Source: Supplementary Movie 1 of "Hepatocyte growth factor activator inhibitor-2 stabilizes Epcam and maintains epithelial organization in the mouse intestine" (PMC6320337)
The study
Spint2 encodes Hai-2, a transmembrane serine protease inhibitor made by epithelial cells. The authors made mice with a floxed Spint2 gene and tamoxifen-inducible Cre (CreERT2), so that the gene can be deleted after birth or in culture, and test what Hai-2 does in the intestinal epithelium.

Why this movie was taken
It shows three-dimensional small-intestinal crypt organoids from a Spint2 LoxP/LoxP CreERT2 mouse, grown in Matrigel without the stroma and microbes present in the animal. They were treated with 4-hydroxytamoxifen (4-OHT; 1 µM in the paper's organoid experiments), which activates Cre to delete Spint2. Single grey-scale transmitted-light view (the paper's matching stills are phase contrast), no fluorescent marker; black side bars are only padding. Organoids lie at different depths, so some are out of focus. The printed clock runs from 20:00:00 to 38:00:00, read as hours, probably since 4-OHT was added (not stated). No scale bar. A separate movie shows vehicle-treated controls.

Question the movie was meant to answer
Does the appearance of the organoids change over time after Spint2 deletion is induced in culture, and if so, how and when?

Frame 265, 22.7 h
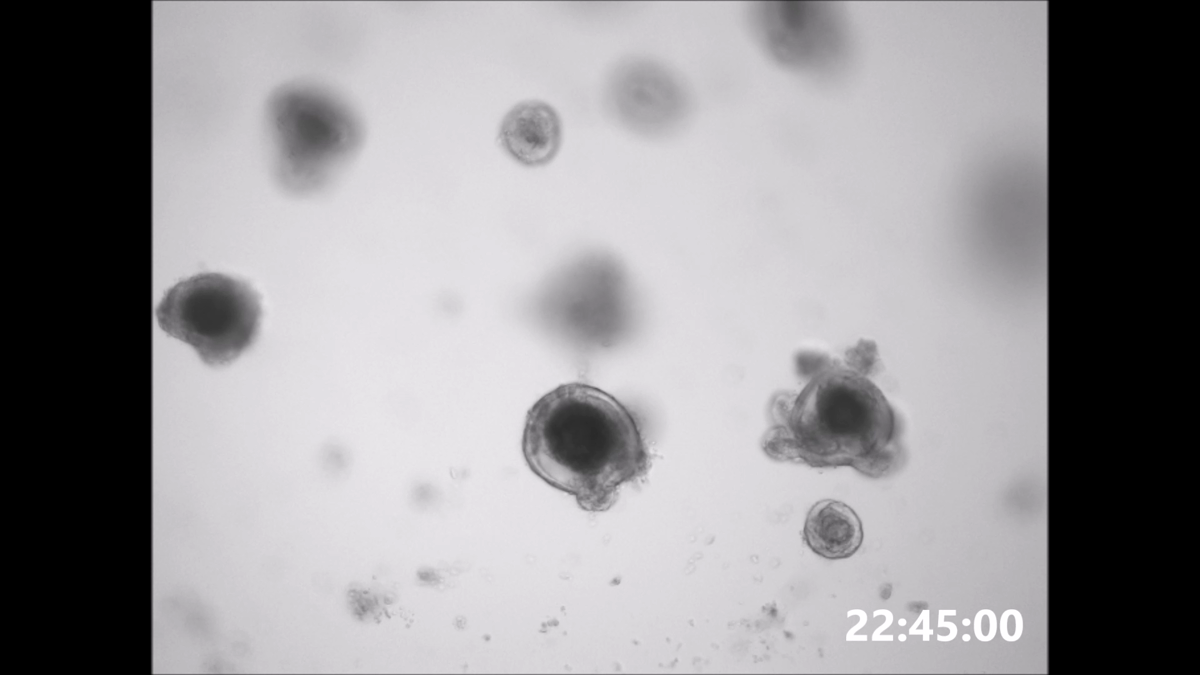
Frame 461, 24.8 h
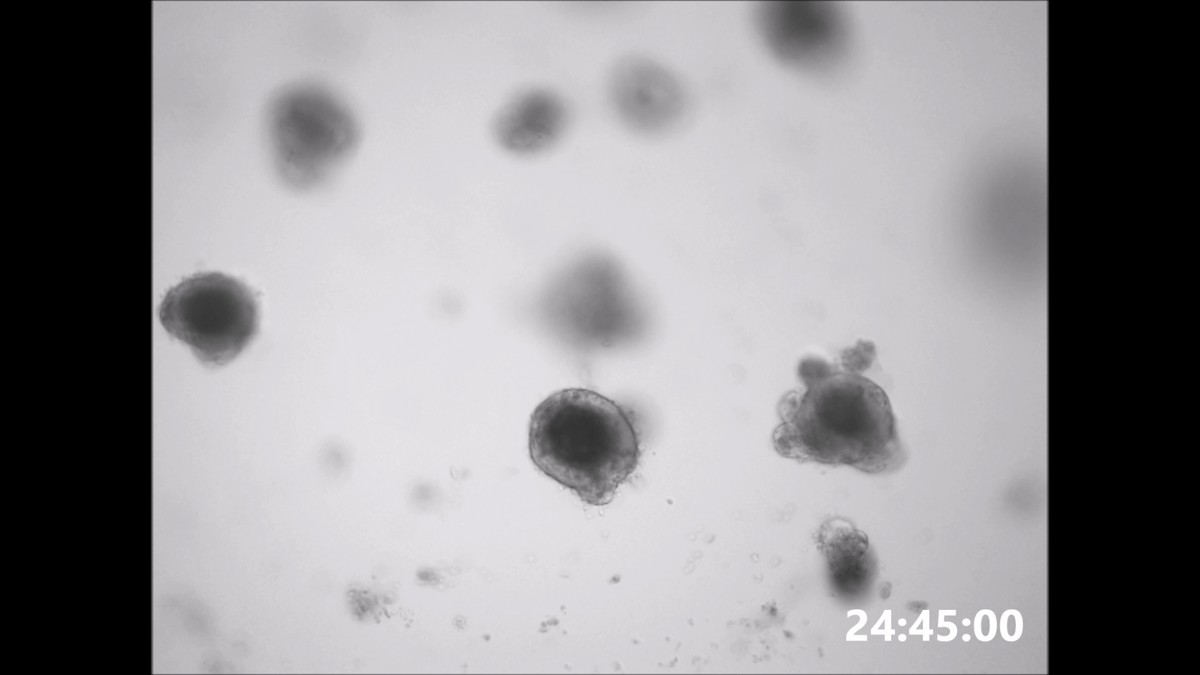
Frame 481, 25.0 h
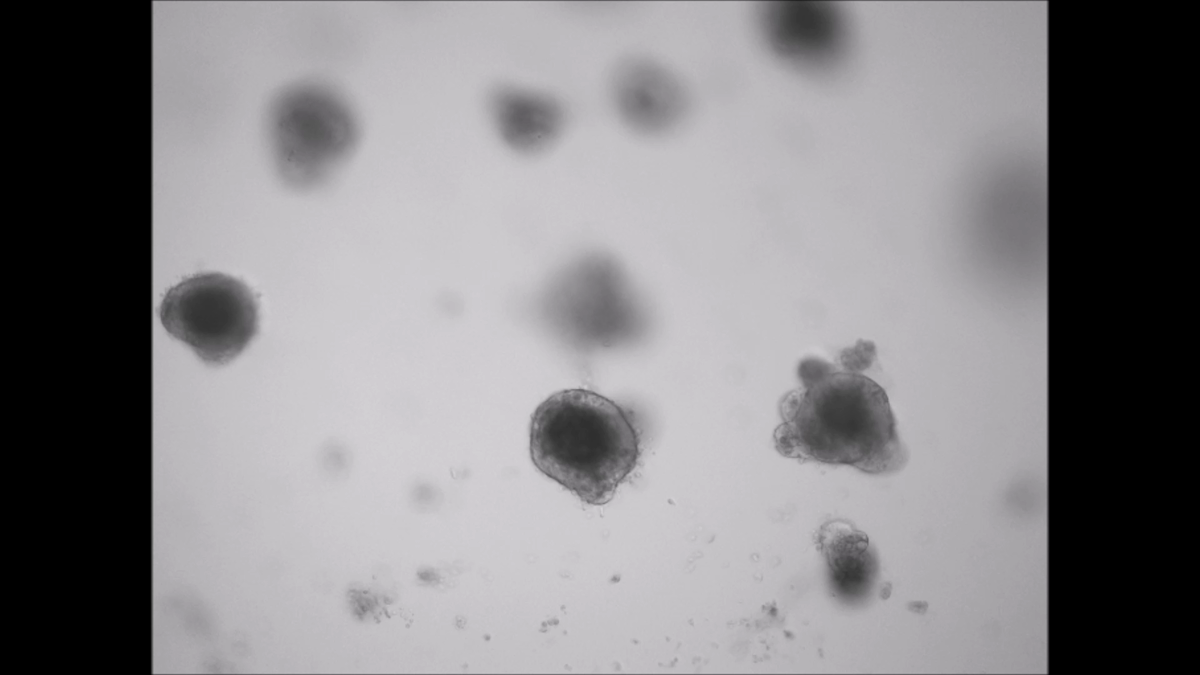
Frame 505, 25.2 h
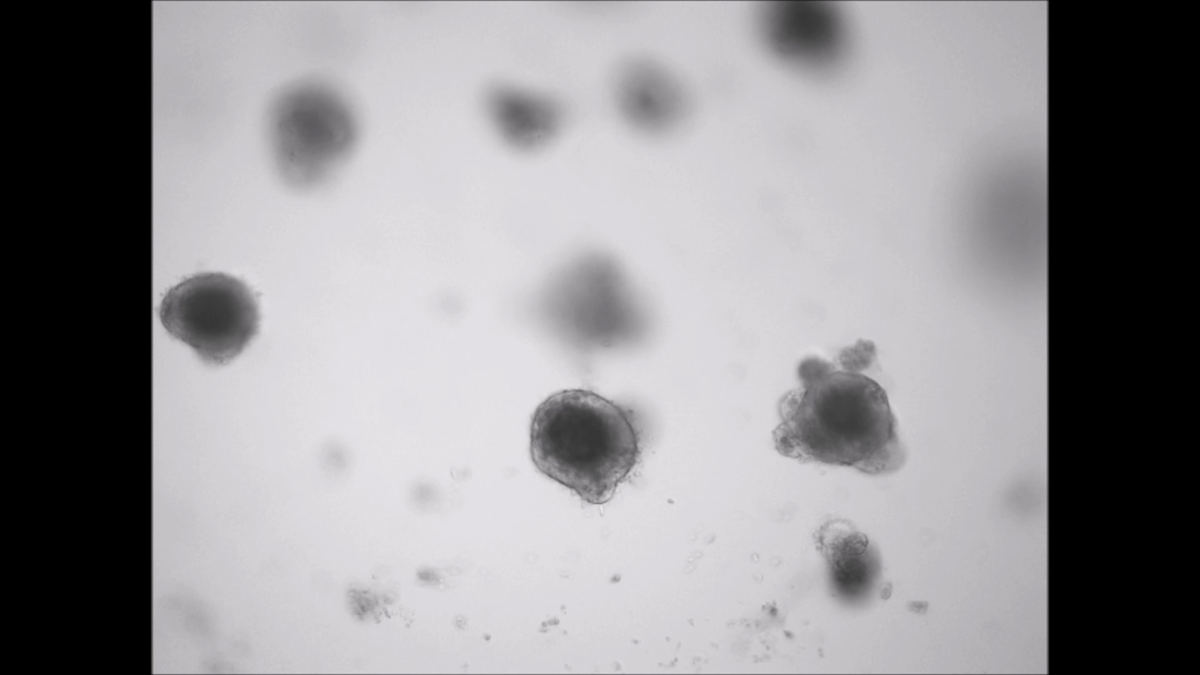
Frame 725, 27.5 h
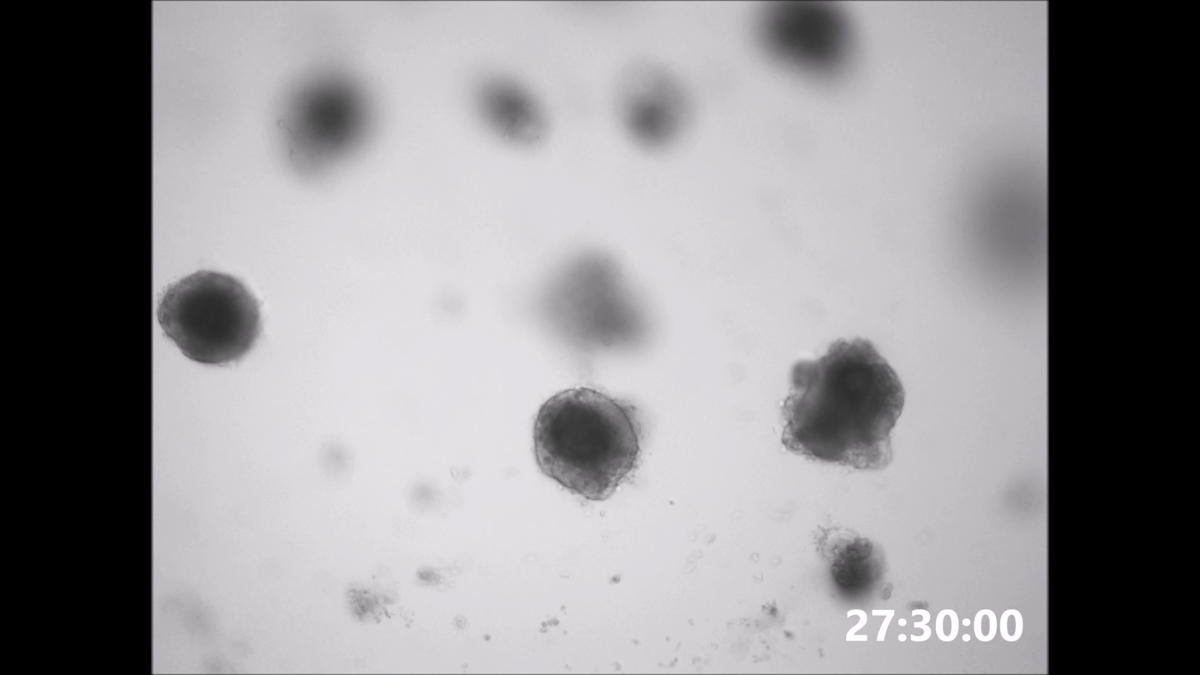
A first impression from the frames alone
The cyst's dense mass leaves its old wall abruptly, and may be the contracted epithelium itself rather than expelled luminal contents. Seen: the cyst is still round, pale and slightly swollen at 23:30. By 24:00 a clear blister with a few rounded cells sits at the old site, and a much darker clump lies beside it, outside the old outline and partly at another focal depth. The clump is comparable in size to the whole former cyst and far denser than anything visible in its lumen half an hour earlier, so expulsion of pre-formed contents, favoured in the notes, is not a complete explanation. Inference: the cell sheet may have lost its attachment at one point and contracted or everted through the breach, leaving basement membrane and a few cells as the blister. Known from other work: organoids lacking EpCAM show raised myosin light-chain phosphorylation, which would favour contraction. Simple collapse with a tilt in depth is the plain alternative.

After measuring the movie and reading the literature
Ruptured gut cyst throws its core sideways
In two of about a dozen gut organoids treated to delete Spint2, the dark core moved out through one side within 15 to 75 minutes; a vehicle-treated organoid showed a milder, slower version, so the link to the gene is not proven.

What was not testable comes first. The movies are unlabelled, single-plane and taken every 15 minutes, with no myosin inhibitor and no 4-OHT control lacking the floxed gene. What the expelled lump is made of, what pushed it and whether Spint2 loss is required for this form of failure are therefore open.

The event itself is real. The small lower cyst starts with a clear rim and an already dark, folded core, and swells and darkens over 3.5 h. Between two consecutive images a dark mass appears beyond its old edge while a clear dome and textured cells remain. Integrated optical density jumps 35% against a usual 0.8%, and the core shifts from 0.10 to 0.32 radii off centre. Static debris and background do not change.

The reader's size argument fails. The lump is 44 px across at half maximum, the earlier core 40 px and the whole cyst about 67 px. Part of the argument stands: the lump is denser, the old wall shrinks at once, and over 3.5 h the remaining tissue is drawn toward the lump, the cleared part of the old disc growing from 24% to 56%.

The same kind of event occurs in one cyst of the second 4-OHT movie, making 2 of about 15 organoids. There a core visible inside its shell darkens while keeping its size, then slides out of one end in about an hour, leaving the shell behind. Darkening alone therefore does not mean that the lump is epithelium.

One result goes against a link to the deletion. A scan of all movies found a vehicle-treated organoid that darkened 18% in one step, without field movement, and whose core then drifted slowly to one side leaving pale residue. It did not leave its outline abruptly, but the control is not clean, and slow one-sided shifts in other treated organoids cannot be counted as specific.

I favour a one-sided breach with exit of the core and later retraction (about 55%). Contraction of the sheet as the driver is possible (about 20%): EpCAM-null organoids show raised myosin phosphorylation, but EpCAM-silenced Caco2 cysts keep their shape and cleavage-resistant EpCAM does not rescue HAI-2-deficient mice.

The paper reports rupture and its 28 h section shows contents at wall gaps. Figures 7-9 and the supplement add rescue data but no such time course. What is left as new is the timing, in two organoids.

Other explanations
1. Epithelial sheet contracts or everts through the breach (reader's idea), about 20%. For: outline shrinks at once, densification, slow retraction; EpCAM-null organoids have raised phospho-myosin light chain and ROCK inhibitors improve integrity (PMC7912093). Against: core-sized clump; Movie 2 shell stays; EpCAM-silenced Caco2 cysts in Matrigel keep their shape (PMC5241865); cleavage-resistant EpCAM does not rescue HAI-2-deficient mice (PMC10482385).
2. Collapse plus tilt or rotation in depth, about 15%. For: clump lies at another focal level; the upper Movie 1 cyst mainly blurs, darkens and shifts. Against: a dome stays in focus at the old site.
3. General organoid death or compaction not specific to Spint2 loss, about 10%. For: the vehicle organoid of checks and late granularity in controls. Against: it was slower, started as a dark body and did not leave its outline in one step; protease inhibitors, matriptase knockdown and Prss8 co-deletion protect 4-OHT-treated organoids (Figs 7b, 8e, 9).
4. Imaging artefact, under 1% for this cyst.

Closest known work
Nearest: PMC6320337 (source; passages and Figs 5, 7, 8, 9 opened): reports organoid rupture after Spint2 deletion, with contents at wall gaps in sections. Left as new: only the time course (core exit in 15-75 min, slow retraction after) in 2 organoids.
PMC7912093 (opened at search terms): EpCAM-deficient intestinal organoids lose integrity, raised phospho-MLC2, helped by ROCK inhibitors and blebbistatin; different gene, no core exit in passages returned.
PMC5241865 (opened at search terms): EpCAM-silenced Caco2 cells show abnormal contractile forces and adhesion fractures, but Matrigel cysts keep correct shape.
PMC10482385 (opened at search terms; main result in abstract): HAI-2-deficient gut failure persists with cleavage-resistant EpCAM.
PMC8076044 (abstract only): plectin loss detaches intestinal cells from basement membrane.

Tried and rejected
Drift, refocus, splice: rejected. Clump as large as the whole cyst: rejected (44 vs 67 px). Integrated OD as conserved mass: rejected; it rises on movement, focus change and overlap. My earlier statement that vehicle organoids show no abrupt step was wrong: a wider scan of all boxes found an 18% step in one vehicle organoid, shown to be real and not a field shift. In that scan the 0.90-radius step in Movie 1 box 7 is probably the neighbouring organoid entering the box, and the 0.72-radius step in Movie 3 box 1 is in a strip containing several objects and coincides with that organoid; neither is counted as core exit. The upper Movie 1 cyst steps 0.31 radii at frames 472-496, next to a brightness jump and out of focus, so it is unclear. Slower one-sided shifts in the upper-right cyst and central organoid of Movie 1 are not counted, since the vehicle organoid shows a similar slow shift. Wrong crops in checks were redone or unused. The control bleb's offset is unreliable (mask includes neighbours).

